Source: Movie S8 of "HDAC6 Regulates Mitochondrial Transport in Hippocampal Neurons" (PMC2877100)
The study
The authors apply drugs to cultured rat hippocampal neurons and film mitochondria in axons, to ask whether the cytoplasmic deacetylase HDAC6, which acts on tubulin, has any role in mitochondrial transport. The drugs include the HDAC6 inhibitor tubacin and niltubacin, a tubacin analog previously reported not to inhibit HDAC6.

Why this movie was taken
It covers the first hour after niltubacin (20 µM) was added. Companion movies cover the hour before and the second hour after. Mitochondria are labelled red with MitoTurboRFP, delivered by lentivirus; no other structure is labelled. Single panel showing one axon segment, by widefield fluorescence with a 63× oil objective. One frame every 10 s, 360 frames; the printed clock (h:min:s) runs from 00:00:00 to 00:59:49. No scale bar is visible, and the direction of the cell body is not stated.

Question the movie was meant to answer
How do mitochondria in this axon segment behave during the first hour after niltubacin is added: which move, how far and how fast, and which stay in place?

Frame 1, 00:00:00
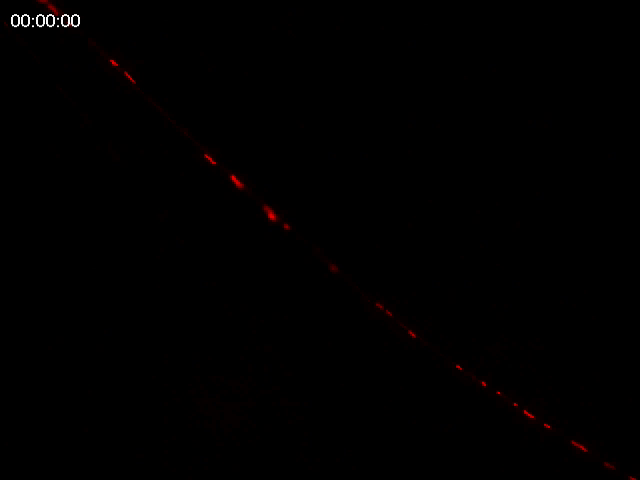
This hippocampal axon holds about twenty separate mitochondria, which supply ATP and buffer calcium far from the cell body. MitoTurboRFP marks only these organelles, so the axon shows mainly as the single file they form. They range from dots to short rods lying along the axon's length, as expected in a narrow process packed with parallel microtubules. Gaps between them are uneven, with several clustered and others widely separated; two or three broader, softer ones may simply lie out of focus.

From other work, axonal microtubules point their plus ends outward. Kinesin-1, coupled through Miro and TRAK adaptors, carries mitochondria toward the tip, and dynein carries them back. Typically most are parked, some by the anchor syntaphilin, while a minority travel at roughly 0.1 to 1 µm/s with pauses.

HDAC6 removes acetyl groups from α-tubulin, and acetylation has been proposed to favour motor binding, so inhibiting HDAC6 might change this traffic. Niltubacin, reportedly inactive against HDAC6, should test whether a tubacin-like molecule acts by another route. The drug has just been added, so this distribution is the starting point. A single frame cannot separate parked from moving mitochondria, and with the cell body's direction unknown, later movement cannot be called anterograde or retrograde.

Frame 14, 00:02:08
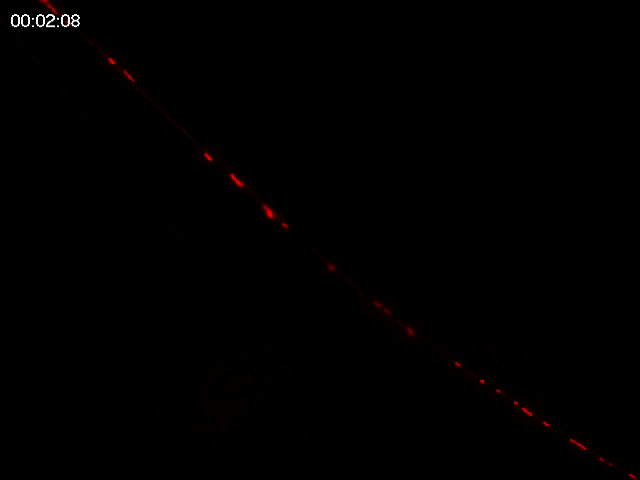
Nearly all the mitochondria in this axon are parked. Over two minutes they keep their order and spacing, and the small shift they share is the whole axon or stage moving, not transport. At the typical speeds quoted earlier, an organelle under steady motor pull would have covered about 13 µm or more, many times its own length, yet none travels past a neighbour and no newcomer passes through. They are probably held by syntaphilin-type anchors or by motors that are not engaged, though the frames cannot tell which.

The clearest local change is in the first rod of the middle group. Between about 1:00 and 1:50 its end facing the next rod draws in and the rod loses roughly a quarter to a third of its length, while its other end holds. A stretched mitochondrion probably relaxed, perhaps as motors at one end let go; its outline stays sharp, so focus is an unlikely cause.

Near the lower end, one soft mitochondrion resolves into a small pair within the first half minute, most likely through sharper focus on a pair already present. So soon after niltubacin, with no baseline here, this stillness cannot be credited to the drug.

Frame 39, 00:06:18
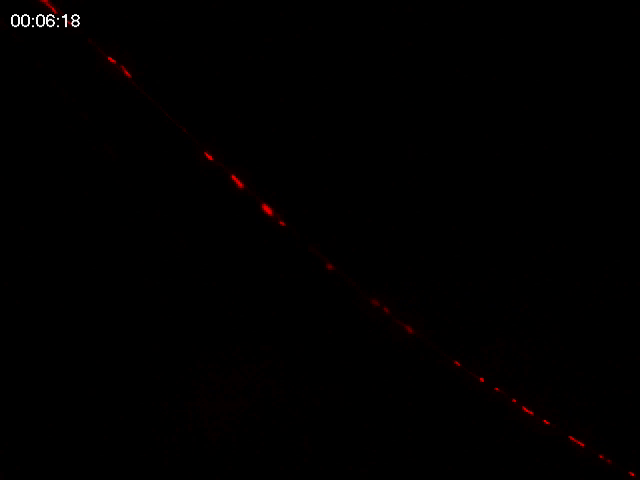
The axon's mitochondria remain almost entirely parked, now for over six minutes, with the same order and nearly the same spacing. None has passed a neighbour, although steady pull at even 0.1 µm/s would have carried one about 25 µm over this interval.

Two organelles move locally. The small companion of the large middle mitochondrion makes a brief excursion: between about 3:10 and 3:40 it approaches the large one by roughly its own length, then by 4:00 has gone more than half of the way back. The large organelle hardly moves meanwhile, so axon drift does not explain it. A short motor pull against an elastic tether would give this quick advance and recoil.

The rod in the upper pair instead creeps gradually toward its neighbour, narrowing the gap by roughly a quarter of the rod's own length while the neighbour barely moves. So slow a shift is probably a mitochondrion tugged within a loose tether, although local deformation of the axon is possible.

The two small mitochondria near the lower end stay separate without drawing apart. Niltubacin has produced no visible burst of transport so far.

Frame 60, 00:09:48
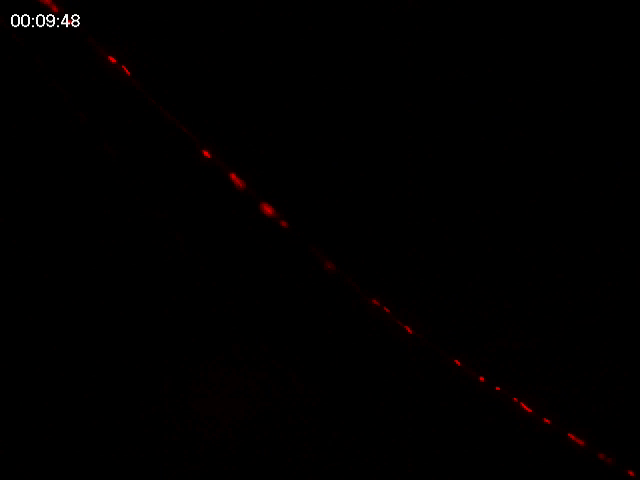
Transport remains almost absent, but two parked mitochondria make small, abrupt moves. In the lower group, a rod shifts toward the small mitochondrion beside it and tilts more steeply, closing much of the gap between them. The step falls between about 7:00 and 7:30, covers roughly a quarter of the rod's length, and is then largely kept. Its neighbours hardly move, so drift cannot explain it. Motors probably engaged briefly before a tether or opposing motors stopped the rod; a local bend in the axon could also tilt it. The two stay distinguishable, so fusion is not shown.

The rod of the upper pair makes a similar but reversible move. At about 8:10 its rear end draws in and its front reaches out until it nearly touches its neighbour; by about 9:20 the front has withdrawn while the rear stays forward, leaving the rod slightly shorter. This suits a brief pull at the leading end, followed by release and contraction.

The large middle mitochondrion and its companion do not close up further. The two small organelles near the lower end blur together again, making a focus-resolved pair likelier than division. About ten minutes into niltubacin, nothing has begun a sustained run.

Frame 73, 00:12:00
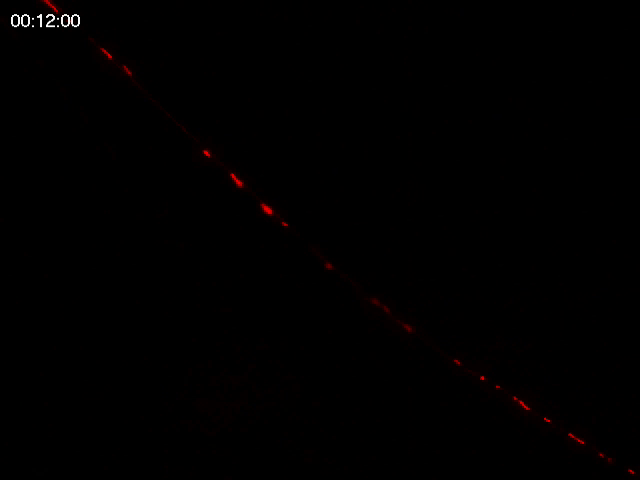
One parked mitochondrion near the upper end of the segment makes a short excursion, the largest seen so far, while the rest hold station. The outer member of the upper pair moves away from its neighbour, mostly between about 10:30 and 11:00, and then nearly stops. The centre-to-centre spacing grows by about half, undoing the earlier creep together. The neighbour stays almost in place, so axon drift cannot explain it. The mover also looks longer, its leading end having advanced farther than its trailing end. Motors pulling from the front against a tether would stretch it this way, though better focus could add apparent length. A brief step that stalls within about one body length suggests local motor engagement rather than release into processive transport.

The broad middle mitochondria sharpen into compact rods after 11:18, showing that defocus, not swelling, made them look wide. The two small ones near the lower end separate again as they sharpen, which favours a pre-existing pair.

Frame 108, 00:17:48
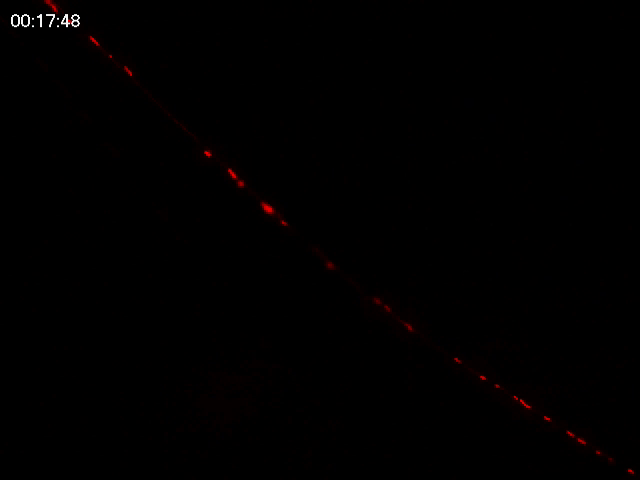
Pulling and probable division are now acting on a few of the axon's mitochondria, while the rest stay parked. The outer rod of the upper pair steps away from its neighbour again, first between about 14:00 and 15:00, then in the last minute, advancing roughly one and a half body lengths overall. Between about 14:10 and 14:30 it leaves a small mitochondrion near its former trailing end. The stretching noted earlier fits motors pulling the front of a tethered organelle until it divides, although an abutting second organelle may simply have been uncovered.

A middle rod also resolves into a rod and a dot, within a single ten-second step at about 12:50: the rod part moves away and the two together span about two fifths more length than before. They stay separate once sharp again, so defocus alone is unlikely. A rod in the lower group shows a gap from about 15:00, but it may already have been an end-to-end pair. Elsewhere, Drp1 constricts mitochondria to divide them; nothing here reports it. The sequence follows niltubacin, but without baseline or control it cannot be attributed to it.

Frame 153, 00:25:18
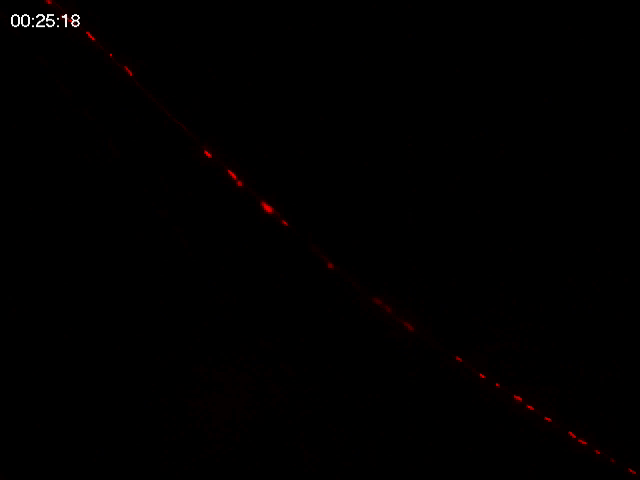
Most of this axon's mitochondria stay parked, but a few sites rearrange locally. In the lower group, the long rod parts in two at about 18:20 to 18:30. For a moment three bodies lie in a row, the small mitochondrion, the near fragment and the far fragment; by 19:00 the near fragment lies against the small mitochondrion, leaving two rods of similar size within nearly the same combined span. Division followed by joining or abutting fits this sequence better than one rod contracting while the other stretched. MitoTurboRFP alone cannot show whether membranes fused.

The outer rod of the upper pair advances about half its length by 20:18, then stops, so motors again probably pulled it briefly before something held it. The small mitochondrion behind it barely shifts and stays distinct, confirming a separate body but not how it arose. Near the lower end, the inner member of the small pair finishes a slow move away from its partner, by most of its own length since 17:00, and parks. The middle rod and dot remain distinguishable through focus changes, though close enough that continuity is possible.

After twenty-five minutes in niltubacin, no sustained run has appeared within this segment.

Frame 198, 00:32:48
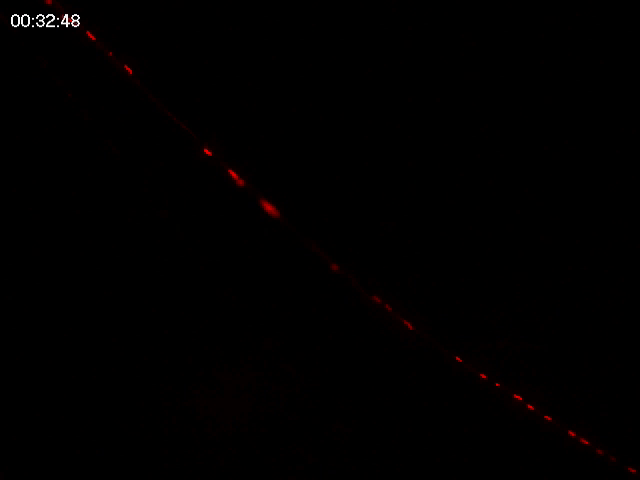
Two small mitochondria make quick moves in opposite directions while nearly all the others stay parked. The dim far member of the small pair near the lower end creeps away from its partner from about 25:00, covers more than twice its own length, and by 29:38 touches the last mitochondrion in view. Ten seconds later a matching dot sits back beside the partner. Rapid recoil on an elastic tether, or motors reversing, fits this slow advance and fast return, although one organelle could have merged at the far end and another appeared.

The small companion of the large middle mitochondrion holds its distance until 30:08, and at 30:18 lies against it, having covered nearly twice its own length in one step. The large organelle stays in place, so axon drift cannot explain it. From 30:28 the two form one elongated body that persists to 32:48. The adjacent rod and dot are still resolved then and blur together only later, so defocus alone is a poor reason for the lost boundary; tight apposition or fusion remains, without evidence of matrix mixing.

The next, isolated mitochondrion shifts by roughly its own width or less away from them, mainly between 27:20 and 29:00. There is still no sustained run.

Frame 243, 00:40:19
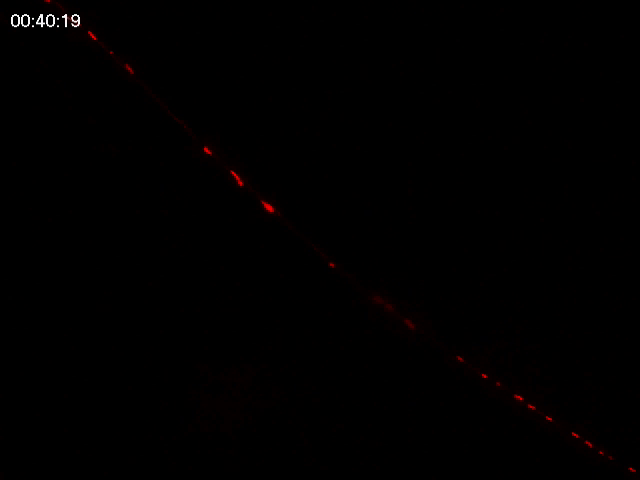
Transport in this axon is still only local: about forty minutes into niltubacin, nearly every mitochondrion keeps its place and order. The far member of the small pair near the lower end repeats its excursion: it moves out by about its own length around 33:00 to 33:50, holds there, then between about 37:00 and 37:20 snaps back to its partner. A slow or held displacement ending in a fast return again suits an elastic tether, or motors that let go or reverse.

The two neighbouring rods above the pair shift gradually in one direction, by somewhat less than half a rod length, narrowing the gap to it, while the mitochondria on either side hardly move. Motors may be creeping both rods along a shared stretch of microtubules, but moving together also suits local stretching of the axon.

The large middle mitochondrion and its companion now form one shorter, compact body in sharp focus, with no clear boundary, so fusion or tight apposition is likely; without a matrix-mixing assay they cannot be separated. The adjacent rod and dot likewise sharpen into one slender, continuous rod, so my earlier suggestion of division there is either undone by rejoining or was never complete.

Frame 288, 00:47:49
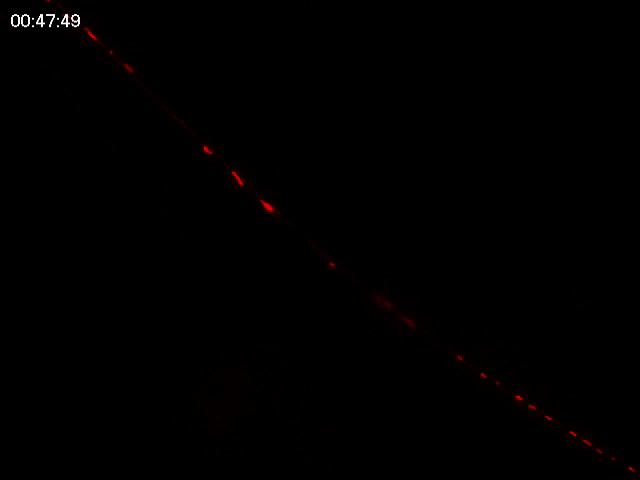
Nearly all of the axon's mitochondria remain parked, but a small newcomer now reaches the outer rod of the upper pair. It lies beyond the rod's leading end, separated by a visible gap at 47:01 and 47:19, and by 47:49 it abuts the rod, making a body about half as long again. It moves opposite to the rod's own earlier steps, so motors of the other polarity may be driving it, or the same motors on oppositely oriented tracks. Contact is clear; fusion is not shown.

Elsewhere, small pulls reverse. Near the lower end, the two rods that had crept together slip back by roughly a third of a rod length or less, while the mitochondrion above them stays put. This fits opposing motors or elastic recoil better than steady one-way pulling. The small pair beyond them widens its spacing by about half: its near member eases away by about 42:20, then the far member shifts slightly the other way, which suggests independent local pulls, although axon stretch is possible.

The middle mitochondrion and its former companion remain one compact body through focus changes, strengthening the case for lasting attachment or fusion without separating them.

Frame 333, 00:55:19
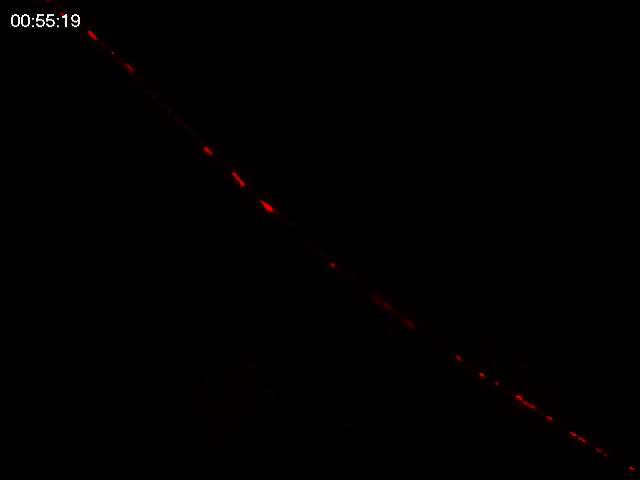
After more than fifty minutes without a sustained run, one mitochondrion enters from beyond the lower end and travels past its parked neighbours. It appears beside the last mitochondrion in view at about 51:39, passes the small pair by 52:49 and the two rods by about 53:20, covering some ten rod lengths in under two minutes. At 53:29 to 53:49 it stands alone between parked organelles, a rod of ordinary size, so this is transport of one organelle rather than stretching of several. It then slows, and at 55:19 bridges the next two rods. Each neighbour keeps its place and regains its size once passed, so fusion is not shown. Sustained drive by kinesin or dynein is the likely cause, with crowding or motor detachment behind the slowing.

The small mitochondrion that reached the outer rod of the upper pair can no longer be told from it after about 48:20, and the joint body soon shortens to nearly rod length, so they are tightly apposed or fused. At about 55:00 the small pair's far member jumps toward its partner, roughly halving their spacing, long after the traveller passed. Other mitochondria remain parked; one late run would not establish a niltubacin effect.

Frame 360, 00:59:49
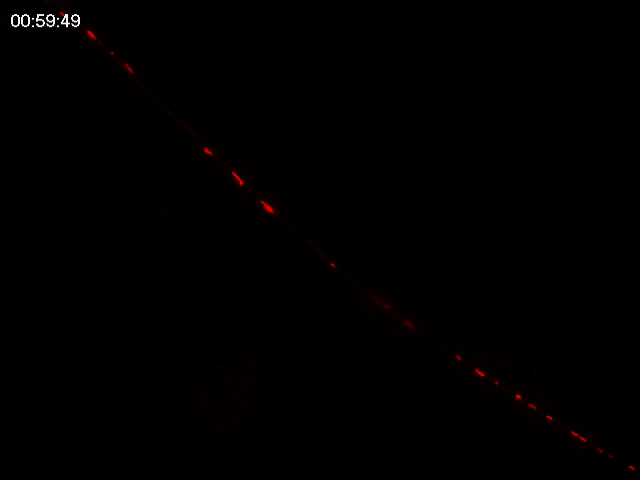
The travelling mitochondrion continues its stop-and-go run through the parked ones in the lower group. It overlaps the rod farther toward the middle from about 55:40 to 58:00, a pause of over two minutes, then breaks free and at 58:09 is seen alone. From 58:19 it lingers about half a minute at the next small dot, moves on by 59:01, and at 59:49 is emerging past the mitochondrion beyond. Each parked organelle regains its earlier size once it leaves, and the bridged rods separate again, so it passes rather than fuses lastingly. Brief content exchange on contact cannot be excluded.

Since entering at 51:39 it has covered about twenty rod lengths in one direction, roughly two and a half per minute including pauses. It slows most beside neighbours, perhaps through crowding or motors letting go. With the cell body's direction unknown, kinesin and dynein are both possible. The small pair has spread apart again.

Over the hour, almost all other mitochondria stayed parked or shifted only locally; from this movie alone, niltubacin's effect cannot be judged.

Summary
Mitochondria supply ATP and buffer calcium along the axon. In other work, kinesin and dynein move them along microtubules while anchors such as syntaphilin hold many in place. In this segment nearly all of the roughly twenty mitochondria kept their order and approximate position throughout the hour.

The exceptions were mostly small, local moves. The outer rod of the upper pair stepped away from its neighbour between about 10:30 and 20:18, covering about three rod lengths and leaving a small mitochondrion near its former site. At about 18:20 to 18:30 a rod in the lower group parted in two, and one piece settled against a small neighbour. At 30:18 a small companion reached the large middle mitochondrion, and the two remained one body to the end. Around 47:00 to 48:20 a small newcomer met the outer upper rod from the other side. The far member of the small pair crept out and snapped back (29:48, 37:20), fitting elastic tethers or opposing motors.

Only from 51:39 did one mitochondrion make a longer, stop-and-go run, entering from beyond the lower end and still under way at 59:49.

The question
Most mitochondria stayed in place, as 00:00 and 59:49 show. The outer upper rod moved in steps and then parked (compare 09:48 with 25:18), and the middle companion moved nearly twice its own length in about ten seconds (30:08 to 30:18). One traveller covered about twenty rod lengths in eight minutes (51:39 to 59:49), averaging roughly 2.5 rod lengths per minute including pauses and more than five at its fastest. Without a scale bar, absolute speeds cannot be given, and my earlier micrometre comparisons were only rough. Direction relative to the cell body is unknown.

The companion movies show the same axon. In the hour before the drug, most mitochondria were likewise parked, and one small mitochondrion crossed most of the segment in about 35 minutes. In the second hour, what is apparently this traveller continues and another follows it in. These long runs all go the same way, at roughly 2 to 2.5 rod lengths per minute with pauses. So this axon shows no obvious arrest or sustained surge after niltubacin, which left tubulin acetylation unchanged in mouse hippocampal neurons elsewhere (PMC2944822). Runs are too few, and there is no vehicle control here, to exclude a smaller effect.

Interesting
First, the outer upper rod lengthened, advanced and left a small mitochondrion behind, which stayed put to 59:49. Motors may pull a tethered organelle until it divides, with the anchored piece remaining. I am sure of the movement but only moderately sure of division. Imaging Drp1 and syntaphilin together with mitochondria, or blocking Drp1, would test this.

Second, the middle companion joined the large mitochondrion by 30:28 and was still inseparable when sharp at 40:19 and 59:49. Lasting apposition is likely; fusion is possible. Photoactivating a matrix marker in one partner would show whether contents mix.

Third, the late traveller lingers beside parked mitochondria, which regain their size after it leaves. Parked organelles may obstruct passage or exchange contents briefly. I am confident that one organelle passes, because it is seen alone at 53:29 to 53:49 and at 58:09, but less so that contact causes pausing, since the first of these pauses was in open axon. Photoactivating the traveller, imaging faster and comparing pause sites with mitochondria-free stretches would test both.

